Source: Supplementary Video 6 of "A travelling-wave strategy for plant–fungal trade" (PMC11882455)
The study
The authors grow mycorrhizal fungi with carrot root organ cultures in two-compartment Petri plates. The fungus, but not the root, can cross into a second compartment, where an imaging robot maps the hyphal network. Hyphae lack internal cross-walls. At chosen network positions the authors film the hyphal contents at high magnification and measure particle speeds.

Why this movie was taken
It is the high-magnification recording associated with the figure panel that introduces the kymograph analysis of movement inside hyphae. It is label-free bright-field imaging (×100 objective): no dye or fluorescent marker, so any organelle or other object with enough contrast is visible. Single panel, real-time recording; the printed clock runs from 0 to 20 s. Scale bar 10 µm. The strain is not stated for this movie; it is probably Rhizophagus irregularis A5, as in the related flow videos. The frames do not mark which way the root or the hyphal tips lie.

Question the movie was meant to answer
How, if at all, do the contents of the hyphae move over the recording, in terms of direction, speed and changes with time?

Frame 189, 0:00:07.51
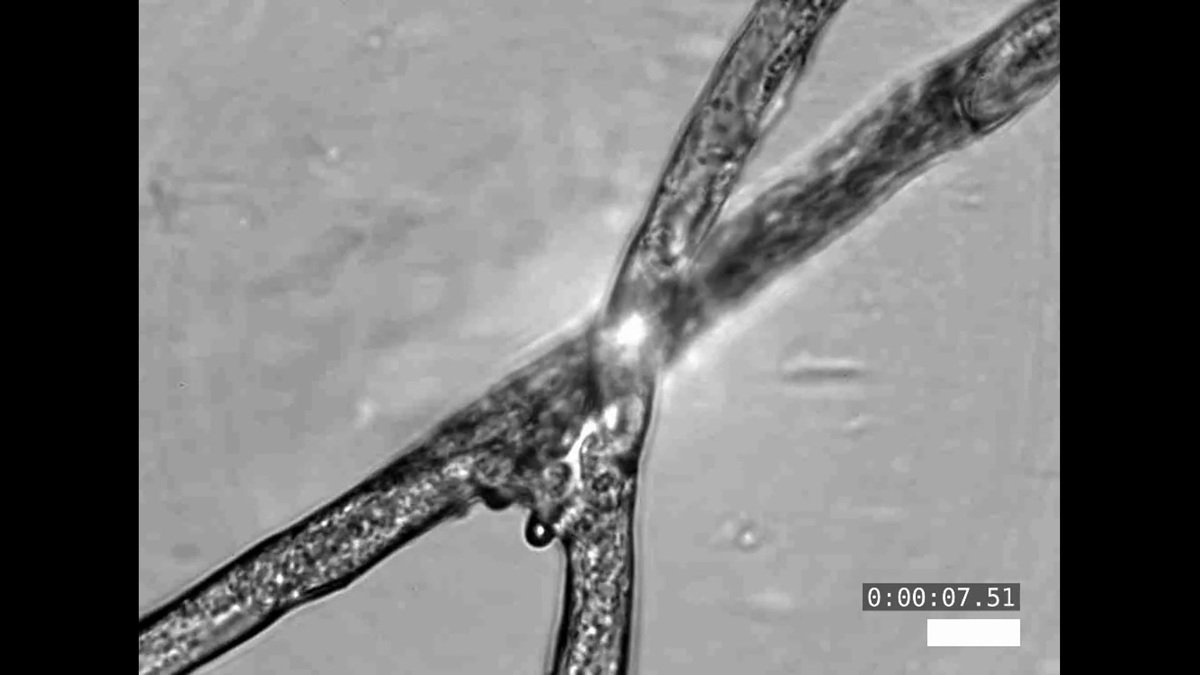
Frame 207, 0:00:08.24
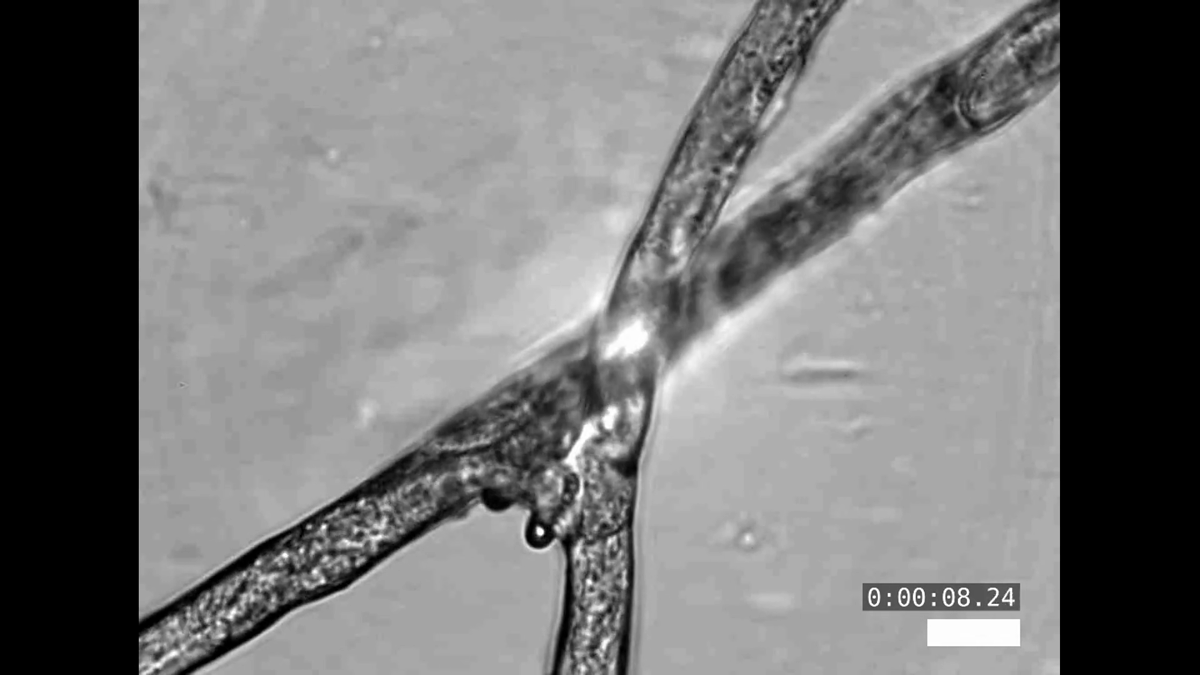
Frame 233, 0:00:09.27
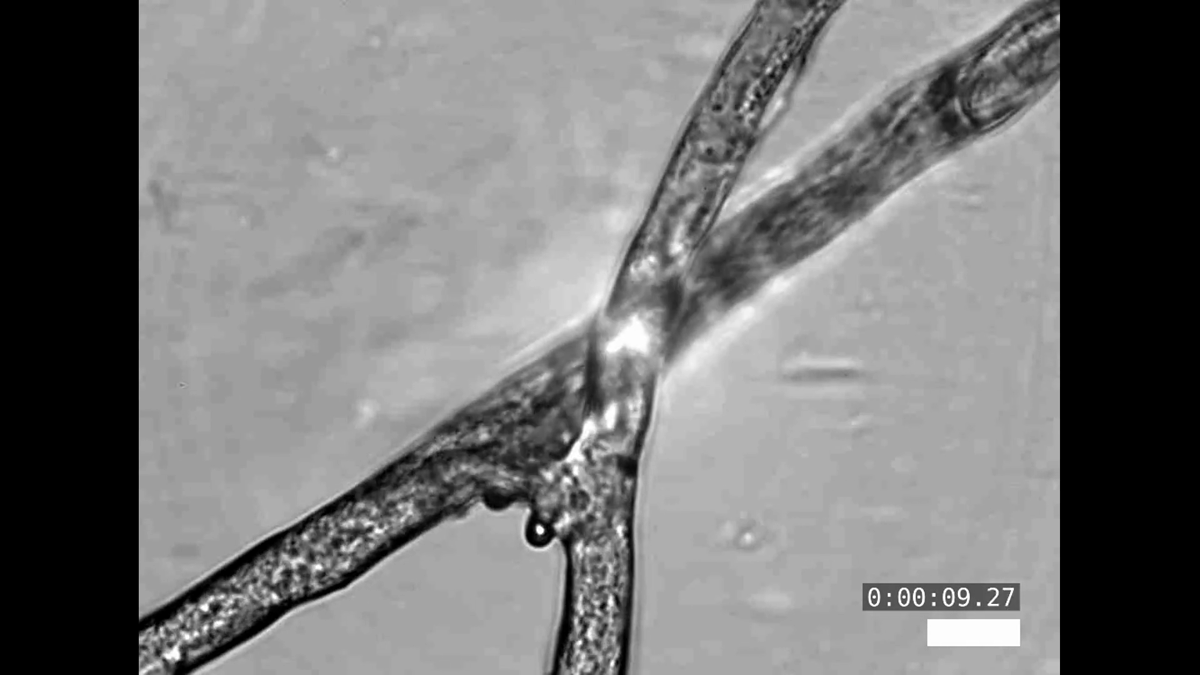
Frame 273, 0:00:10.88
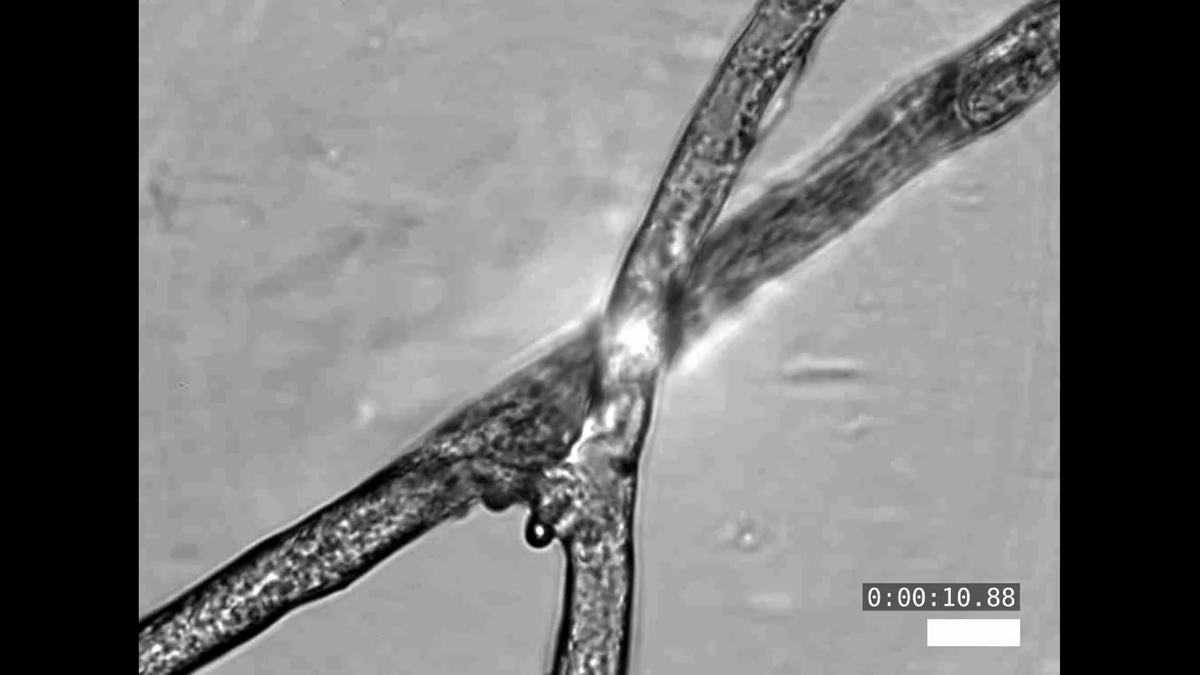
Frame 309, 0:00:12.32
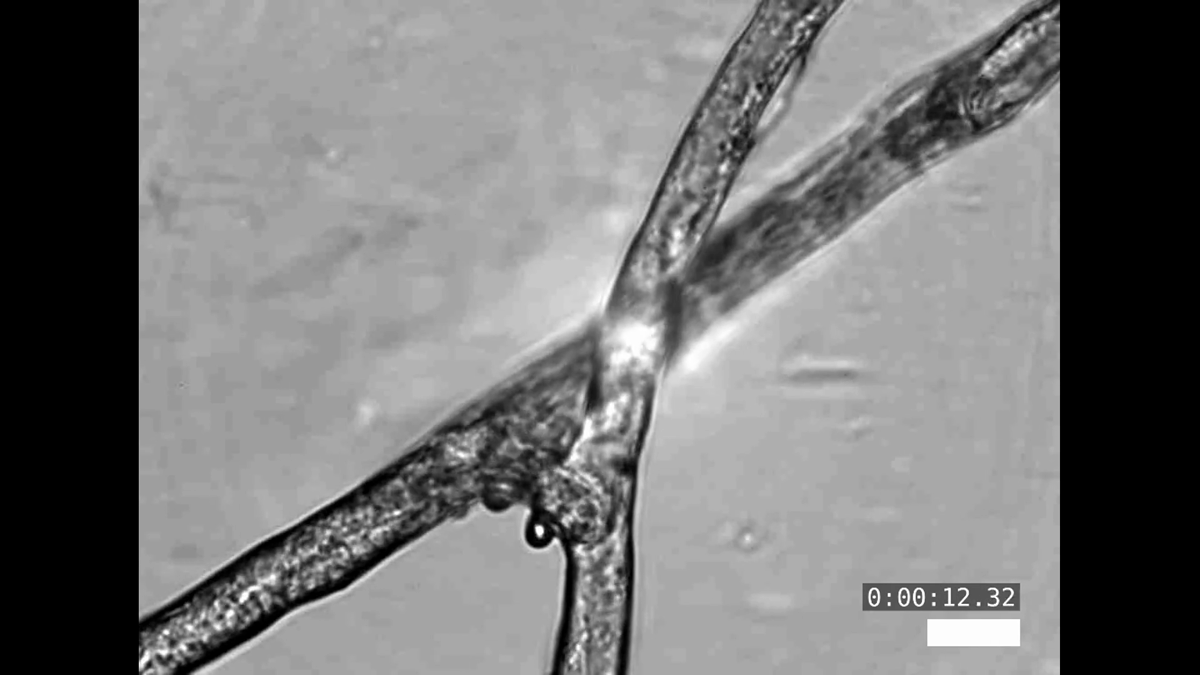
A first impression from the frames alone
The bright boundary between the two hyphae bends, shortens and fades as the crossing stream appears, and does not visibly return. Seen: the line is a long, straight diagonal edge at about 2-6 s (frames 58-143). It is curved around ring-shaped bodies at 7.4-9 s, short by about 10 s, and mostly gone from about 11.4 s to the end, when one granular or smooth region spans the crotch and lower arm. Note 2 took it for a fixed wall or contact edge, and a rigid wall should not do this. Inference: it may be a deformable partition (membrane, gel edge or refractive step between two cytoplasms) that opens or equalises and so gates exchange. Focus drift or matching refractive index after mixing are the main alternatives. A pore whose conductance changes within seconds would matter for how a network routes flow.

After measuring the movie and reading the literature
Moving edge at fungal junction is swept away
At one junction between two fungal threads, a thin bright edge in the contents shifts left and then right as the flow reverses, and is lost at about 10 seconds, around when one stream appears to start feeding the other thread.

What failed or is missing comes first. The test that the line moves with the flow did not beat its null: r is 0.91 and 0.81, shifted-series 95% limits are 0.92 and 0.89, and one of three sham lines gives 0.88. No membrane dye, z-stack, cross-section or particle count exists, so the cause is untested. Everything here is one event at one junction; 0 of 3 other movies showed an equivalent, by eye only.

What is seen: the bright line has a fixed upper lip, which dims but lasts, and a mobile part across an opening about 6 µm tall. The mobile part lies 1.7 µm left of its start at frame 90 and 1.3 µm right at frame 225 in one kymograph. A dark ring-shaped body pushes it right, and it cannot be followed after about frames 241-255. Bead sharpness does not fall then, although a slow focus change runs through the movie.

The streams run up, reverse at frames 85-105 and run down. In frames 280-290 the arm above the opening moves at only 0.4-0.5 µm/s while the arm below runs at 5-6, and rightward speed in the opening peaks at 2.4. The lower/above speed ratio rises from 1.2-2.2 to 8.5 in one method and to about 3.8 in another. If contents are incompressible, extra volume probably enters through the opening. Depth, cross-section and two-way lanes were not measured, so this is inference, and inflow may have begun before the line was lost.

Explanation: I favour a content boundary swept through an opening that already existed (60%). Left and upper arms had slowed by frame 210, before the loss, so changed drive may be enough. Against this, lower-arm speed rose from 3.2-3.5 to 5.1-5.5 µm/s just as the line went, the fit at one of two heights includes a speed term, and texture retraces only near the turn. A yielding membrane or gel film (20%) therefore stays open.

The paper reports reversal and two-way flow from this movie, but not this boundary in the passages read. The nearest opened work describes breached septa and refilling in Rhizophagus. What is left as new is one case of a mobile, non-permanent boundary at a junction, not a demonstrated gate.

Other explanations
1. Deformable membrane or gel film that yields and so gates flow (20%). For: thin line anchored at both lips; little cross flow until frame ~240; lower-arm speed rise and line loss nearly coincide. Against: line looks interrupted already in frames 25-40; the speed ratio varied 1.2-2.2 while the line was present, so a seal was never shown; left arm and upper arm had slowed by frame 210, before the loss, so a change in drive may suffice.
2. Fixed wall, with contents at different depths in projection (12%). For: one focal plane; fixed upper lip; no single particle was tracked across. Against: a ring body and granular tongue appear to cross; the arm below outruns the arm above 3.8-8.5 fold in frames 280-320, suggesting another inlet, though depth, cross-section and two-way lanes are unmeasured.
3. Slow focus change (6%). For: debris sharpness falls and wall sharpness rises slowly; both lips dim after frame 300. Against: line loss at ~240-255 is faster, and bead sharpness does not fall then.
4. Recording or splice artefact (2%). Against: no duplicate frames or cut before frame 502.

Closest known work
Nearest opened: PMC10964749 (AMF-SporeChip): in Rhizophagus, septa form during cytoplasm retraction and are later breached, with cytoplasm pumped back. Same: a barrier goes and contents enter. Differs: true septa along asymbiotic hyphae. Left as new: one seconds-scale case of a mobile boundary between two reversing streams at a junction.
PMC11882455 (opened): same movie; reversal and two-way flow only.
PMC12712441 (opened): review of AMF streaming, fusion continuity, retention septa and septum removal.
PMC7600787 (opened): review of fungal syncytia; flow can change direction dramatically on fusion, and cytoplasm mixes.
PMC6775453 (not opened; search summary): nuclear rerouting in branched Phytophthora hyphae.
All were read by keyword. 8 searches of open-access titles and abstracts; absence of a match is weak evidence.

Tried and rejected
Line position against flow displacement: not significant against shifted and sham nulls. Per-frame ridge tracing: close to granular null and jumps. Retrace across the whole reversal: weak except near the turn. Texture level in the opening: no clean step. First lanes for the left arm and far upper arm were misplaced and discarded; the left arm was redone by block matching. Speed ratio as a measure of inflow: direction agrees between methods, size does not (8.5 against about 3.8). The 28-px window in the opening spans both sides of the line, so early cross flow there is a mixed measure.

